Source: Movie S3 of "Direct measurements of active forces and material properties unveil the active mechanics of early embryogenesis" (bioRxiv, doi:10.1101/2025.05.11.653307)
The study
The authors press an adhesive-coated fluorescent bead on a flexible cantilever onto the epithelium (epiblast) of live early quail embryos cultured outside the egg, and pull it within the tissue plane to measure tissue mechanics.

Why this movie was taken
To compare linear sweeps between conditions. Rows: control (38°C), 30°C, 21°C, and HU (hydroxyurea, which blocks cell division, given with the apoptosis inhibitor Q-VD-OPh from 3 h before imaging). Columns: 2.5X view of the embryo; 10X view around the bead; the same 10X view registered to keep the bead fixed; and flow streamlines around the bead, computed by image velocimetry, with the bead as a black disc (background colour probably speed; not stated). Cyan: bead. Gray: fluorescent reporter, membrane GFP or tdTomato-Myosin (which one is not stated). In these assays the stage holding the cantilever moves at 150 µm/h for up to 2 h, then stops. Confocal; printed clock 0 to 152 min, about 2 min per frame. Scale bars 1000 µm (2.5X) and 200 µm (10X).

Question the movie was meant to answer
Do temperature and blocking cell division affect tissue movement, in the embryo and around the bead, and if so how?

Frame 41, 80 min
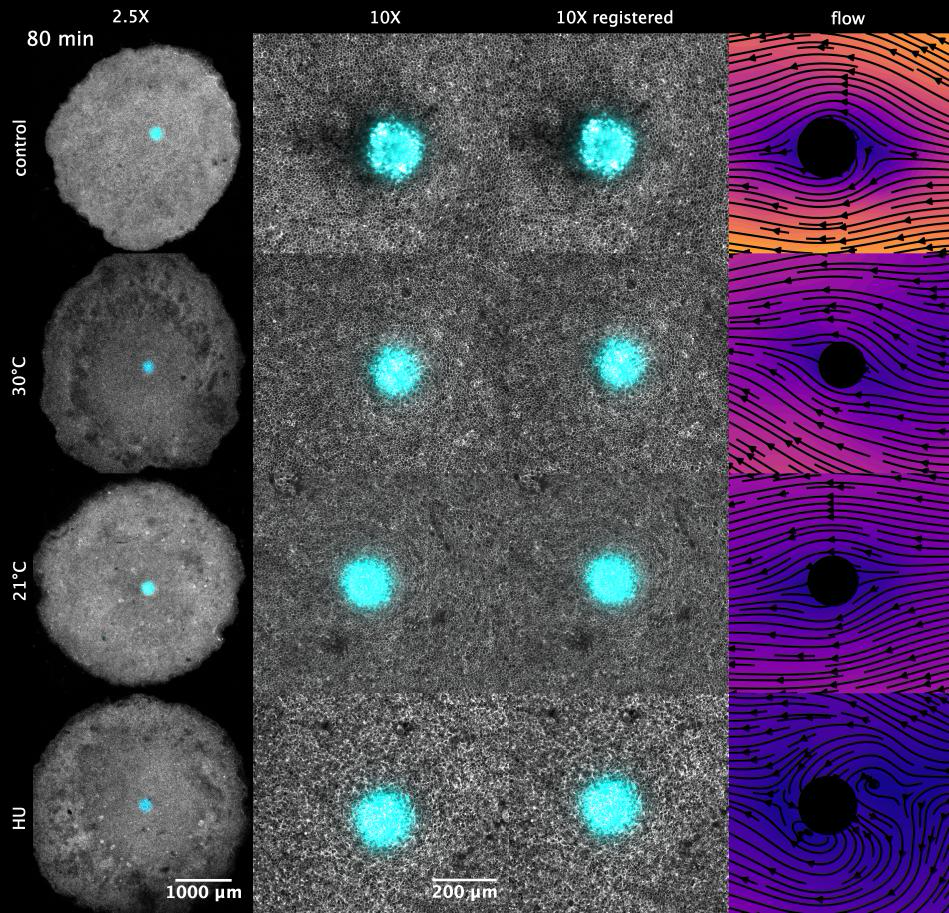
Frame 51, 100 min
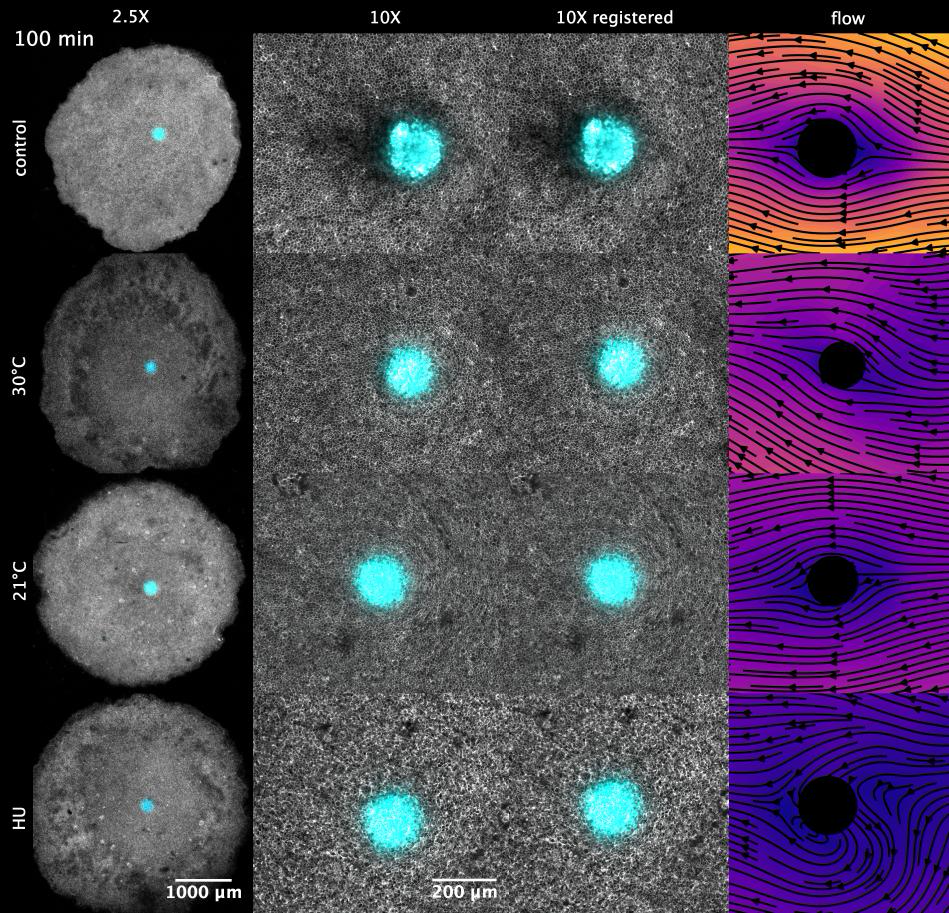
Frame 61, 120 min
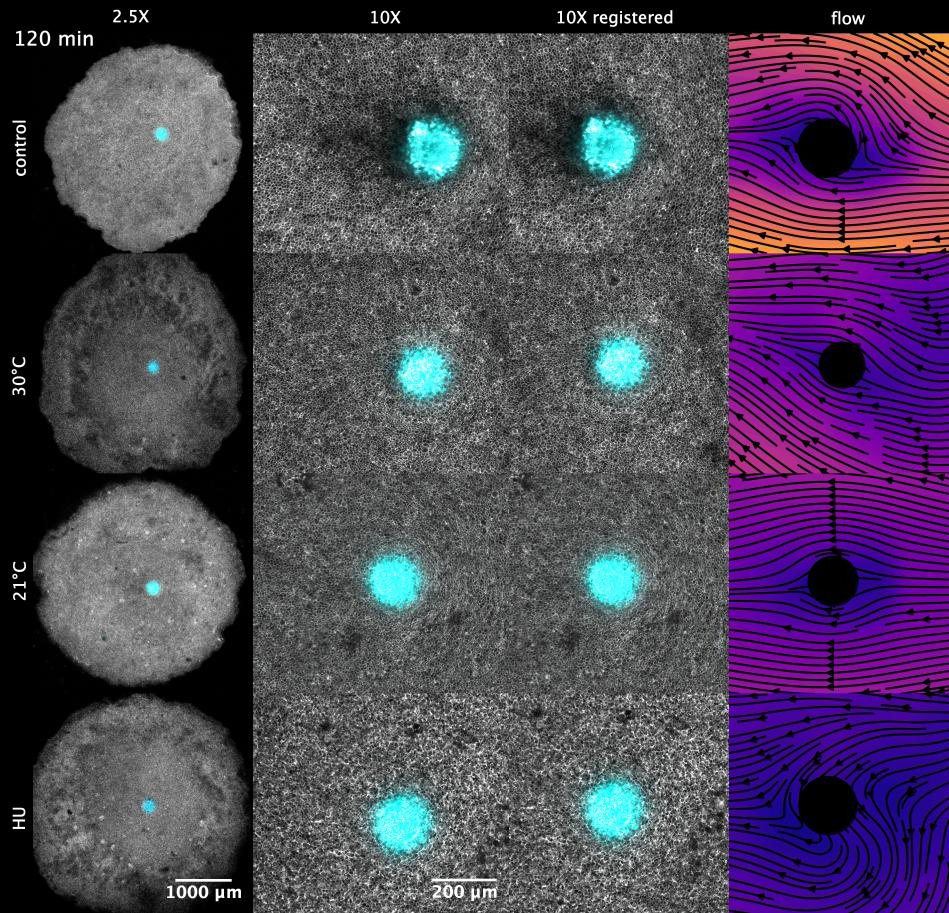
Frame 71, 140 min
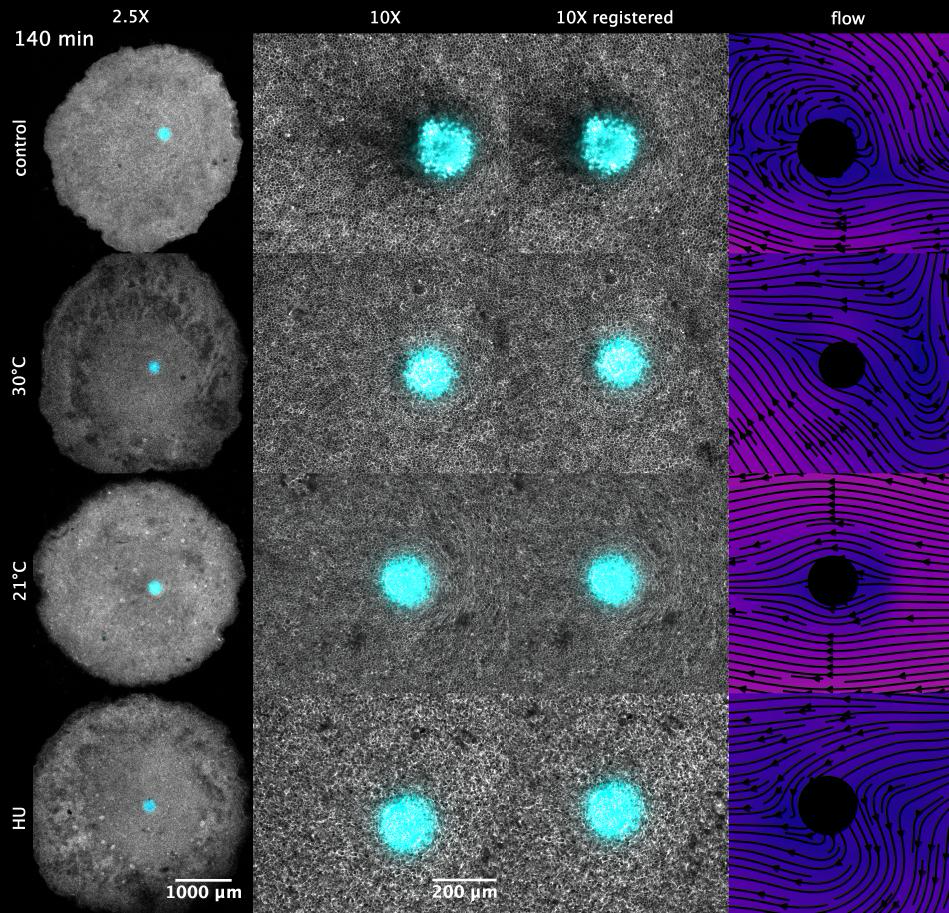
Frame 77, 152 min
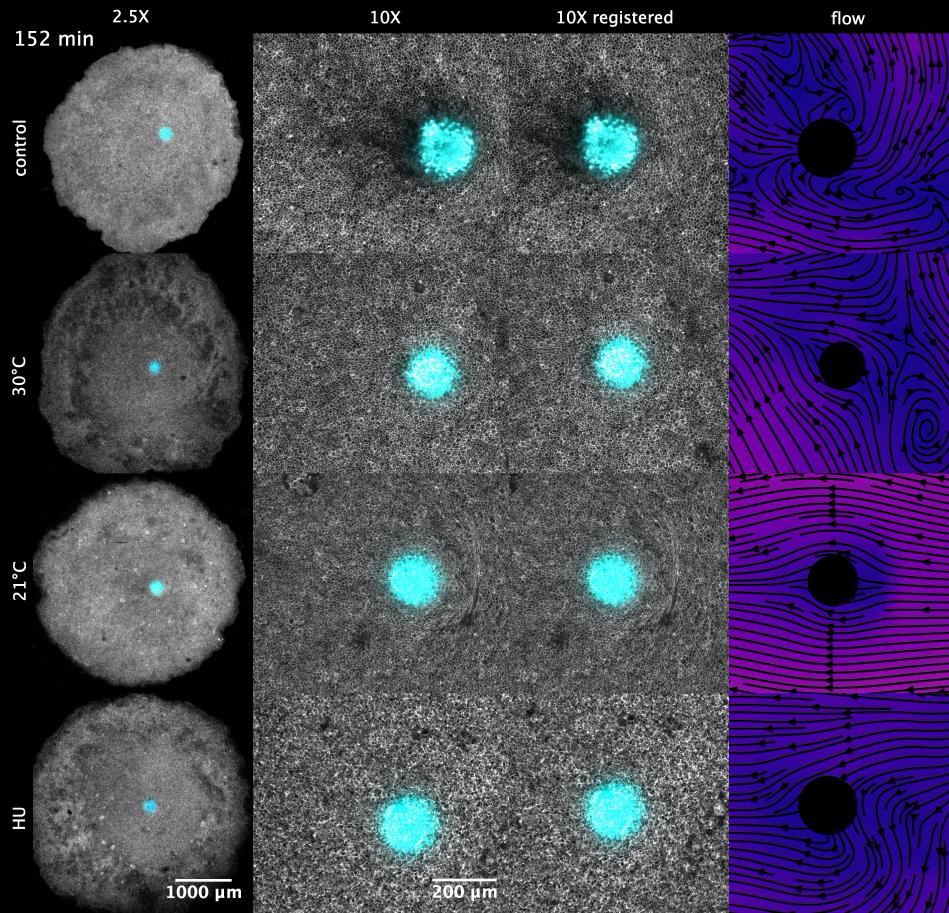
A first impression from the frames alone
Arcs ahead of the cold bead sharpen into a crease. In the frames, faint arcs seem to gather ahead of the 21°C bead from roughly 95–110 min. They are clear by 140 min and form a line about 200 µm from the bead centre by 152 min. No comparable line is clear in the other rows. Inference: cold cells may be compressed faster than they exchange neighbours, so the sheet buckles, or cell rows align into a compaction front. Vitelline membrane wrinkling or a focus change could look similar.

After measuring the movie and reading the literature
Cold embryo sheet creases ahead of pulled bead
In the one cold (21°C) quail embryo filmed, the cell sheet ahead of a pulled bead lost about a third of its visible area in a narrow band and then formed a sharp curved line there, possibly a small fold, which was not seen in the one embryo shown for each of three other conditions.

Three things could not be tested: whether the line is a fold (no z-stack), whether cold causes it (one embryo per condition), and whether missing cell rearrangement is the mechanism. What follows is seen in 1 of 1 embryo at 21°C and in 0 of 3 embryos in the other rows.

A bead stuck to the early quail epiblast is dragged sideways, squeezing the tissue ahead of it. In the cold embryo a curved line forms about 210 µm ahead of the bead centre, about 175 µm long, in both the raw and the bead-registered views. It comes later than the first reader thought: a bright patch at frames 67-71, a line by 73-74, and a dark groove that rises from background to about nine times background variation by frame 77. The earlier arcs are only a slight texture change.

Motion is the stronger evidence. Late in the pull, tissue next to the cold bead moves as a plug and speed drops steeply beyond it. Area there falls to 0.93, 0.91, 0.83 and then 0.69 in overlapping 28-frame windows. A whole-field null test supports this: the final minimum lies directly ahead of the bead, while the field median stays near 1; no control or 30°C patch falls below 0.84, and one HU patch at the image edge reaches 0.76. Tracking windows of three sizes give 0.65-0.71, and frames before the sharp line already give 0.78-0.79. The control shortened about as much in its own windows but widened by 15-25%, keeping about 0.9-1.0 of its area.

The simplest account is that the cold sheet does not spread sideways enough, loses projected area, and finally folds. Tilt at the rim of the indentation, which Fig. 1 shows exists, or taller cells remain possible. Several results weaken the link to cold. HU, which also lacks division, did not crease, though it was squeezed less. The cold bead was still moving when the others had nearly stopped. Bead travel and clock do not match Fig. 2d exactly. Movie S1 has a faint brief rim line without comparable area loss.

The paper's text and the figures of this experiment (Fig. 4, S3) do not show the crease; its model takes area change as given. Passive buckling is known in the fly, and low fluidity favouring 3D deformation in growing sheets and chick tissue. What is left is a new case of a known kind. Side views at 21°C and 38°C at equal travel, in several embryos, would decide it.

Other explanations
1. In-plane compaction, cells narrower and taller with no fold (about 17%). For: gradual area loss precedes the line. Against: abrupt groove in frames 75-77.
2. Sheet tilting at the rim of the bead's indentation (about 13%). For: Fig. 1a, c draw and image the sheet indented under the bead; tilt would lower projected area; Movie S1 has a faint rim line. Against: the line is about 85 µm beyond a 125 µm bead radius, the minimum is a detached band with area gain next to the bead (1.10 at r 36-44), and sharpness is constant.
3. Vitelline membrane wrinkle, debris or hypoblast (about 5%). For: the groove ends in a dark patch; an earlier dark streak at about frames 36-54 came and faded. Against: labelled cells themselves converge into the line.
These three compete with the fold reading (65%). Separately, as to cause:
4. Longer pulling or this one embryo rather than cold; cannot be excluded. At frames 71-77 the 21°C bead moves 1.3 px/frame, the others 0.1-0.4. Against: the control bead travelled farther (about 404 against 297 µm) without a line. Fig. 2d gives a 300 µm stage travel in a 120-min sweep, so a 404 µm control travel and continued 21°C motion suggest that row scales, clocks or protocols differ, or that tissue drift adds to the motion; exact cross-row matching is unsafe.
5. Registration, tracking-window or splice artefact: rejected.

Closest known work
Nearest opened in idea: PMC9069393 (passages): with low fluidity a compression gradient strengthens and leads to 3D layering, with high fluidity to in-plane rearrangement, in cultured sheets and chicken embryos. Differs: driven by growth, and the outcome is stratification through division reorientation.
PMC12527943 (passages opened): in Drosophila without the cephalic furrow, colliding tissues buckle passively and abruptly. Same: late passive buckle under in-plane collision. Differs: endogenous forces, fly, no cooling; division there adds compression.
Source preprint (opened): same experiment; higher viscosity and no rearrangement at 21°C; no crease or local area loss reported.
PMC10344780 and PMC11175506: abstracts only (fluidity set by cell cycle in mouse neuroepithelium; junction-scale buckling in histoblasts).
Left as new: a local, self-narrowing area loss followed by a crease ahead of an external load in one cold avian epiblast. Buckling of compressed suspended monolayers is recalled from memory; my searches did not return it, so absence from print is not shown.

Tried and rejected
Arc-coherent contrast as proof: rejected, not above random centres at the 99th percentile and higher in Movie S1. Circumferential texture as early arcs: small rise, and 30°C starts higher. 2.5X view: no crease resolved. Early dark streak at about frames 36-54 as a first crease: not separable from debris. Match at equal bead travel (35 px): similar in 30°C and HU, but control points at r above 60 px had left the field, so the key bin is missing for control there. In the last frames of control and 30°C the raw view no longer covers the whole zone ahead, which limits the statement that no line is seen there. HU minimum 0.76 in frames 1-29: at the field edge near the scale bar, treated as a likely edge effect but not proven.

